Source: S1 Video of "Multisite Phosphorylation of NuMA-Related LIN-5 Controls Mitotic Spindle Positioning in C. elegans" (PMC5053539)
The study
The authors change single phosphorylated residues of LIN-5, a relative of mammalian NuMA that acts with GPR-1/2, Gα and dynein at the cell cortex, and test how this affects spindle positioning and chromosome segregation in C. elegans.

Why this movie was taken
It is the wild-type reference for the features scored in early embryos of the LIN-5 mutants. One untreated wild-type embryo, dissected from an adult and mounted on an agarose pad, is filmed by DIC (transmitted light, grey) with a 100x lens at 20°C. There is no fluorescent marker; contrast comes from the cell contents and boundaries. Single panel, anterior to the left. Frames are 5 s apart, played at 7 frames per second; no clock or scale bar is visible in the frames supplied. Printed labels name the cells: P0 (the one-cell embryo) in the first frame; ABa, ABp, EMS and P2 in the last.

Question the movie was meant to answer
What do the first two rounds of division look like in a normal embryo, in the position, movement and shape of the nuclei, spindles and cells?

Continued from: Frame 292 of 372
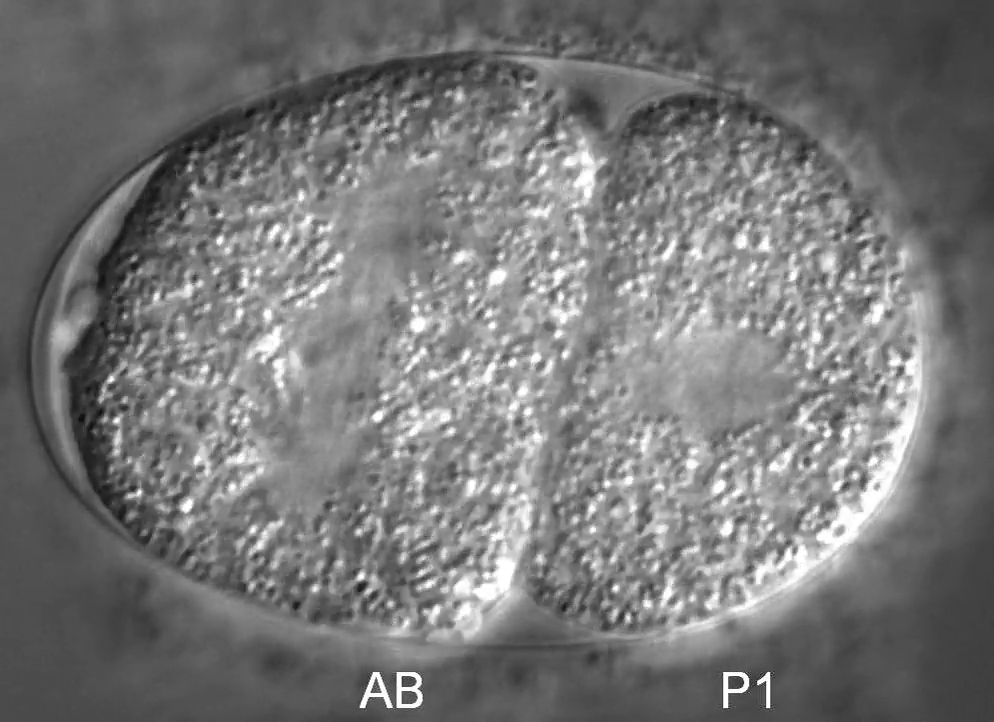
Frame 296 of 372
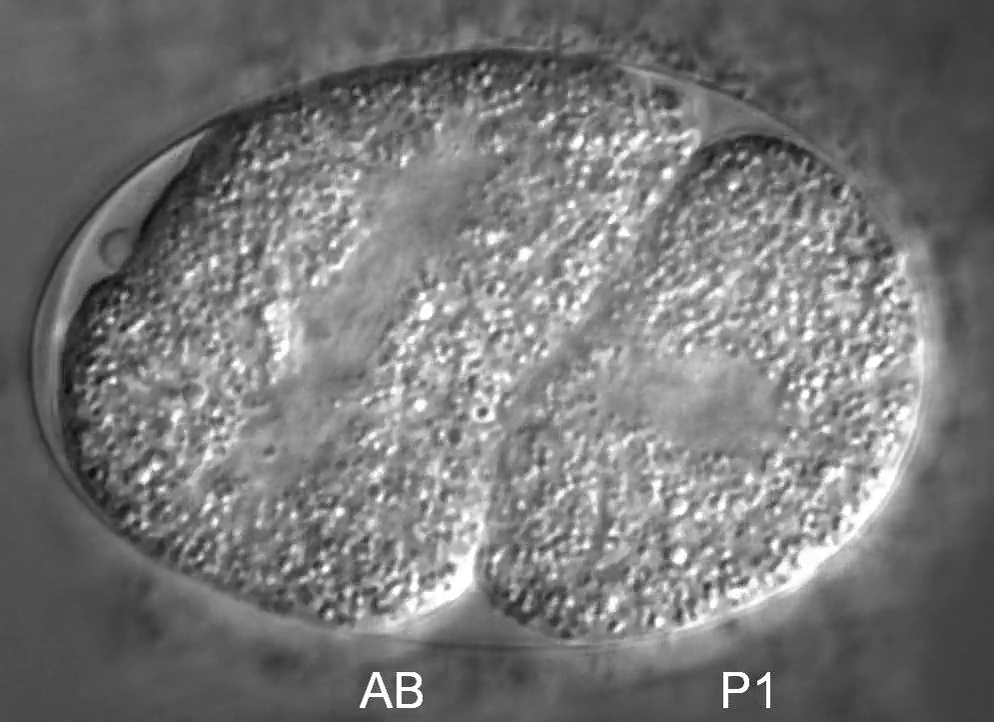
AB's spindle is swinging quickly from the transverse axis toward the long axis, supporting the skew noted earlier. Within 20 s its tilt grew from roughly 20° to 35°. The AB–P1 contact turned the same way almost continuously, one edge moving posteriorly more than twice as far as the other moved anteriorly. In other work, changing RhoA signalling changes AB's chiral cortical flow and the rate of skew without changing the rate of spindle elongation [PMC7394549], so cortical flow is the likelier main driver, within the limits set by the eggshell; DIC does not resolve the flow here.

AB's anterior cortex now has a distinct notch, and the contact has developed a bend into AB. Both lie roughly near the spindle's equatorial region, so they may be early cytokinetic furrowing, but no boundary crosses AB. The round body beside the anterior cortex, probably a polar body, shifted along with it.

P1 keeps its axial clear zone, tilted slightly in the same sense as AB's turn, and its spindle shows no clear elongation. Passive carrying by AB and pulling on P1's own asters could both give this small tilt.

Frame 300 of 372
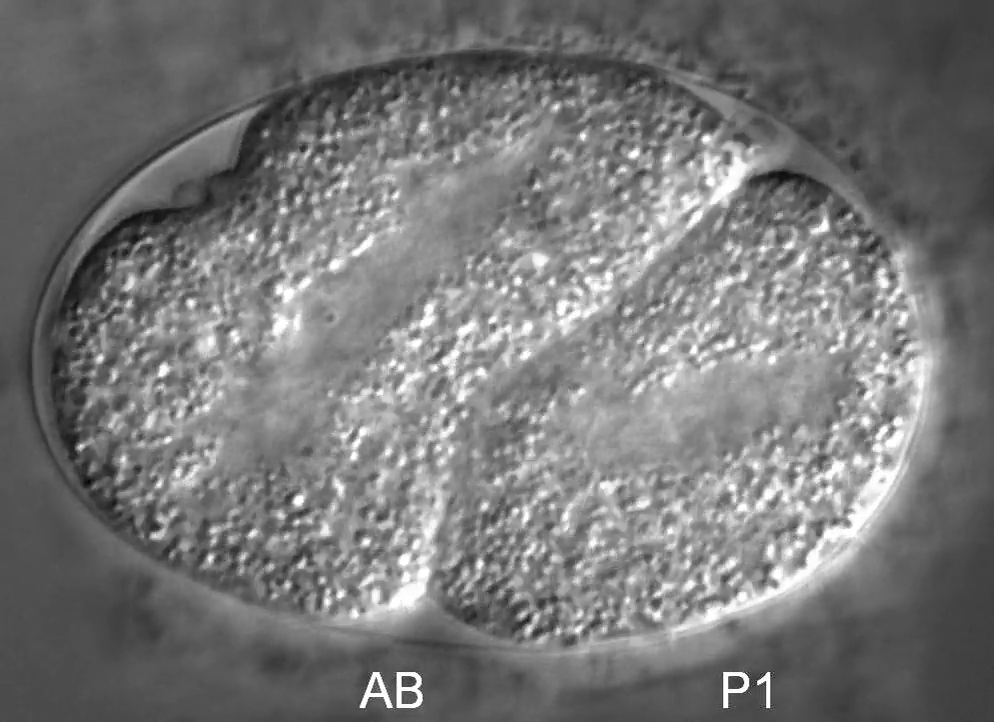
AB is still turning its elongating spindle toward the long axis, while its equatorial cortex starts to look like a furrow. The spindle's tilt increased more slowly, from roughly 35° to 45° over 20 s, as its fibrous, granule-poor zone lengthened, consistent with anaphase elongation. The anterior notch deepened and slid around the cortex with the polar body, and the bend in the contact sharpened. Both lie close to the plane across the spindle's middle, strengthening the furrow reading, but no boundary crosses AB. The edges of the contact now moved by similar amounts, one posteriorly and one anteriorly, so AB is turning as a whole, probably making room for ABp posterior to ABa.

P1's clear zone lengthened steadily and its posterior end swung sideways, against the direction of AB's turn, so P1's spindle is not simply carried by its neighbour. Cortical LIN-5–dynein pulling on P1's own asters is more likely, but anaphase is not established.

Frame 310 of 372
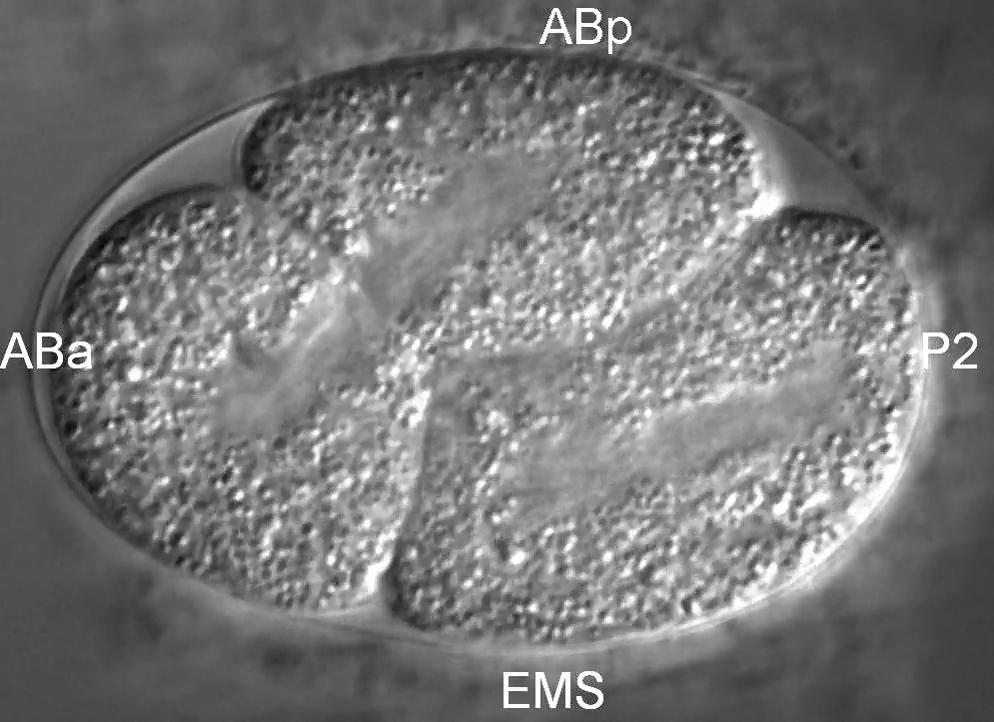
AB is in cytokinesis, splitting into ABa and ABp, while P1 has probably entered anaphase. AB's notch became a deep cleft within about 15–25 s, confirming that it was a furrow. It then cut toward the spindle's middle, and by the end a faint boundary reaches the fibrous midzone, which is pinched and crossed by a thin line. In other work, RhoA-driven actomyosin contraction powers this ingression. The cleft came almost entirely from the free surface; on the opposite side, the bend in the P1 contact sharpened into a corner pointing at the midzone. Completion is not proven.

AB's turn has slowed, with the contact's edges moving little, so most of the skew preceded deep furrowing. ABp now lies posterior to ABa, on the side its position defines as dorsal.

P1's spindle zone lengthened and narrowed, mostly anteriorly and ventrally. The labels already name EMS and P2, but P1 shows no furrow and is still one cell, lagging AB as expected.

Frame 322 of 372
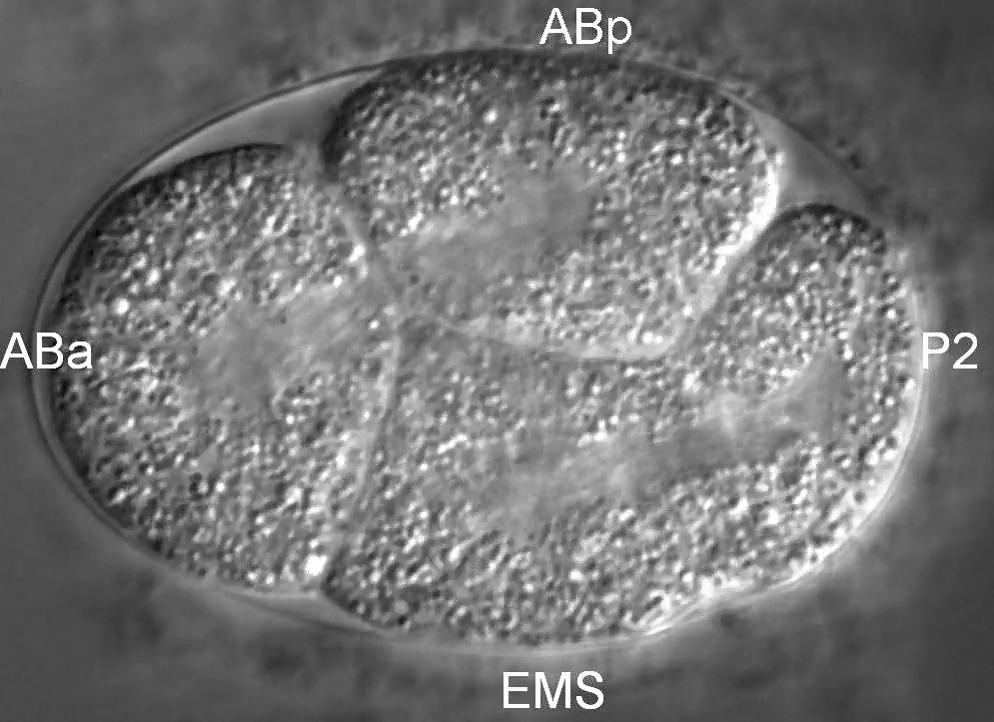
ABa and ABp now look separated, while P1 enters cytokinesis. Within about 40–60 s the AB boundary extended from the cleft to the corner touching P1. Fibrous clear areas persist on both sides, fitting late telophase with leftover midzone and aster microtubules. Neither daughter nucleus is sharply outlined, and DIC cannot show abscission.

P1's spindle zone stayed oblique, with little net lengthening. In the last 10–20 s its ventral cortex indented opposite a corner where ABp bulges into it. Both sites face the middle of the spindle, posterior of P1's centre, so this is probably an early furrow that would give a larger EMS and smaller P2. P1's posterior clear area also broadened crosswise, perhaps an aster stretched by stronger cortical pulling, as suggested in P0. No boundary crosses P1 yet.

The ventral end of the ABa–P1 contact slid anteriorly while the AB cleft moved posteriorly. Rearrangement therefore continued through furrowing, probably driven by cortical tension and P1's anaphase elongation within the eggshell.

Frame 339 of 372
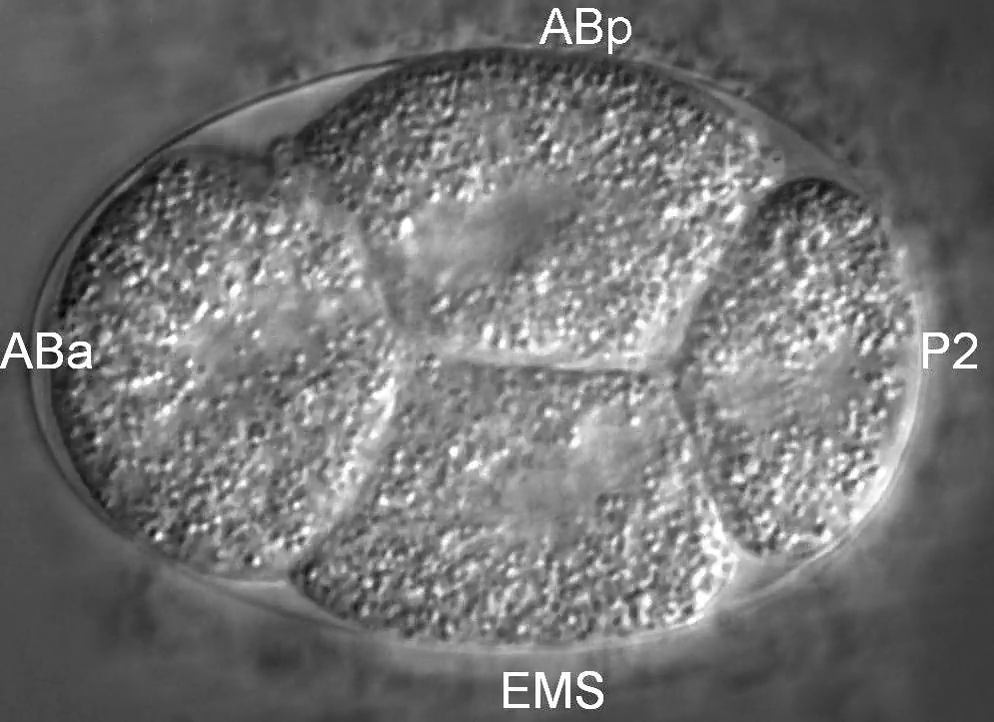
P1 has divided into a larger EMS and a smaller P2, completing the four-cell arrangement. The ventral indentation deepened into a cleft within about 15 s, confirming an early furrow, and a boundary reached the ABp corner by about 30–45 s. As in AB, the furrow cut mainly from the free surface, through the spindle midzone. Actomyosin contraction probably drove it, while the off-centre spindle accounts for the unequal daughters.

The EMS–P2 contact then lengthened ventrally and narrowed the cleft, probably through adhesion as the furrow relaxed. Meanwhile the ABp–EMS contact straightened and ABp spread anteriorly over a shallower ABa cleft. P2 now touches both ABp and EMS, but not ABa in this plane; in other work these contacts carry Notch and Wnt signals that specify fates.

Granules refilled the former midzone, and P2's crosswise posterior aster faded, consistent with microtubule disassembly at mitotic exit. No nucleus is sharply outlined yet.

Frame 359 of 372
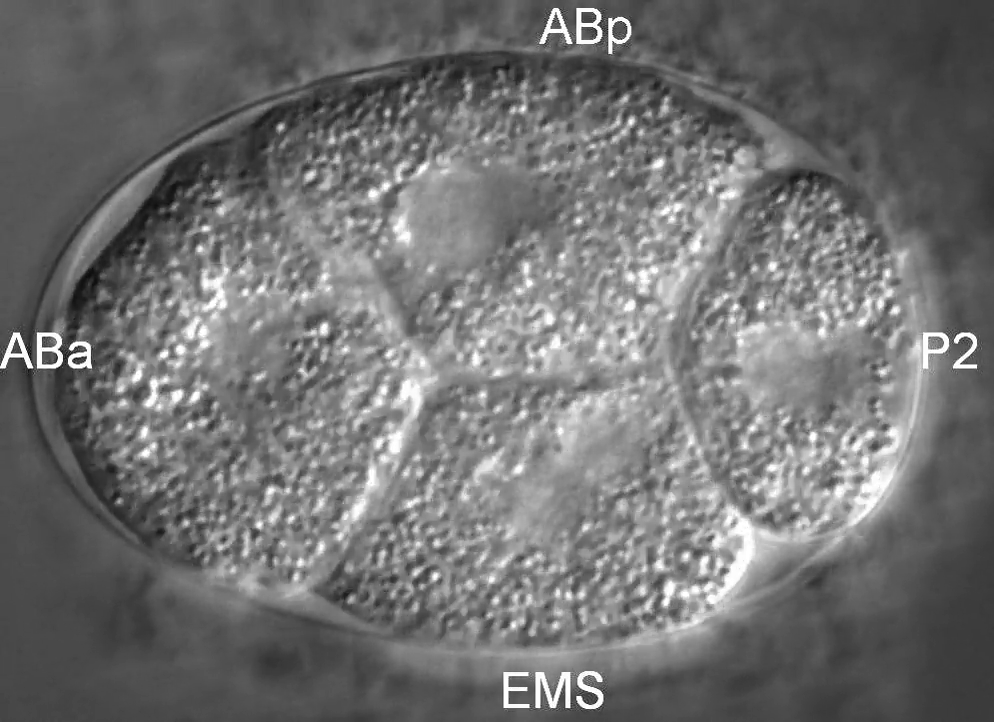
All four cells are leaving mitosis, with nuclei re-forming first in ABp and P2. ABp's oblique clear area condensed over about 50 s into a rounded, sharper-edged nucleus. P2's clear patch became distinct only in the second half and is still irregular, consistent with the later division of the P lineage. Envelopes are probably sealing around the chromatin and import is expanding them. EMS keeps an oblique, unrounded clear area and ABa only a faint one, so either they lag or their nuclei lie partly out of focus.

The ABa–ABp cleft flattened within about 35–50 s, mostly by a lengthening contact, probably through adhesion as furrow contractility fades. ABp's dorsal edge crept anteriorly while its junction with ABa and EMS moved posteriorly and ventrally, tilting that contact and refining the rhomboid packing. P2 rounded up, its corner toward ABp and EMS smoothing into a curve, and the ventral EMS–P2 gap reopened slightly, which suggests rising tension in P2's cortex.

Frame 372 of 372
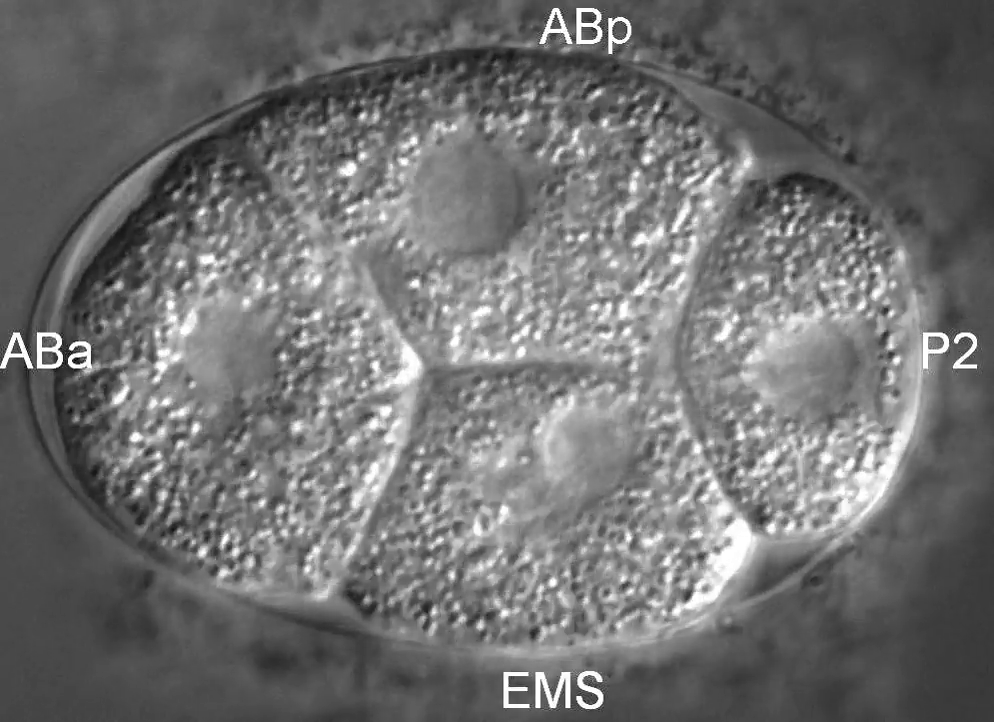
All four cells are now rebuilding interphase nuclei, completing the second round of division. EMS's oblique clear area resolved over about 20–30 s into a rounded nucleus at its dorsal-posterior end, with a fading granule-poor tail ventrally and anteriorly. The area therefore probably combined re-forming nucleus with leftover aster or spindle microtubules, now disassembling. P2's patch lost faint streaks toward EMS and rounded up, while ABp's nucleus sharpened into a smooth disc and shifted slightly dorsally. Envelope sealing and nuclear import probably underlie these changes. ABa's patch became clearer but stayed diffuse; because AB daughters normally keep close time, focus explains this better than a true lag behind ABp.

ABp's dorsal edge continued creeping anteriorly over ABa, the ventral ABa–EMS junction moved posteriorly, and the dorsal gap between ABp and P2 widened, so cortical tension and adhesion are probably still adjusting the rhomboid packing. No new spindle is visible.

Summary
The zygote uses its polarity to place each spindle and divide into four unequal, ordered cells in about 31 min. The pseudocleavage furrow relaxed by about 2 min, and the pronuclei met by about 2.5 min. The joined pair then centred and rotated, reaching the long axis by about 5.5 min. The axial spindle was in place by 8 min, then lengthened mainly posteriorly while its posterior pole rocked for three to four cycles of roughly 25 s. An off-centre furrow appeared at just under 10 min and gave a larger AB and smaller P1, both with round nuclei by 15 min.

AB's envelope broke down at about 21–22 min and P1's at about 24 min, after P1's centrosomes turned toward AB at about 19–21 min. AB's transverse spindle skewed and P1's formed axially. AB split at about 26–27 min, P1 at about 27.5 min, and nuclei were re-forming by 30–31 min. From other work, LIN-5–GPR–Gα recruits dynein to pull on astral microtubules, and actomyosin shapes the cortex and turns AB; neither was visible here.

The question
The movie answers this clearly for nuclear position, spindle axis and cell shape. Pronuclei start apart in frame 1, P0's spindle lies axially just posterior of centre in frame 98, and AB's lies transversely while P1's nucleus is intact in frame 269. AB's skewed spindle and P1's axial-to-oblique one appear in frames 292–310, and the four-cell rhomboid in frame 372. P0's rocking is also resolved, though at 5 s per frame each cycle has only about five samples, so its amplitude may be underestimated.

It answers only partly for P1 rotation and chromosomes. In P1, one granule-poor aster can be followed round the nucleus to face AB, but the other is lost from focus, so the angle is unmeasured. Segregation fidelity cannot be judged. One embryo gives no normal range and tests no LIN-5 function.

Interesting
1. AB and P1 furrowed almost entirely from their free surfaces, with a corner forming on the contact side (frames 310–339). Adhesion may restrain contractility at the contact. The pattern is clear in this focal plane, the cause uncertain; 3D imaging of myosin and E-cadherin, with HMR-1 depletion or isolated cells, would test it.

2. The AB–P1 contact bowed into P1, nearly straightened as AB entered mitosis, then bowed into P1 again before AB's skew (frames 222–291). Cortical tension rising in AB, then P1, then AB again could explain this. The shape changes are clear, the pressure differences a moderate guess; cortical ablation, or reducing the AB–P1 delay, would test it.

3. The posterior aster broadened crosswise in P0 and again in P1, then faded, whereas P0's anterior one stayed rounder and a granule-poor area there persisted longer (frames 145–179, 322–339). In P0, GPR-1/2 depletion is known to abolish the expansion of centrosome material and modestly slow its posterior loss [PMC5829501], so pulling probably stretches the posterior centrosome. I am moderately sure in P0, less in P1; labelled tubulin and SPD-5 in P1 with GPR-1/2 depletion would test whether the same holds there, with care because some GFP::SPD-5 tags impair flattening [PMC13643532].

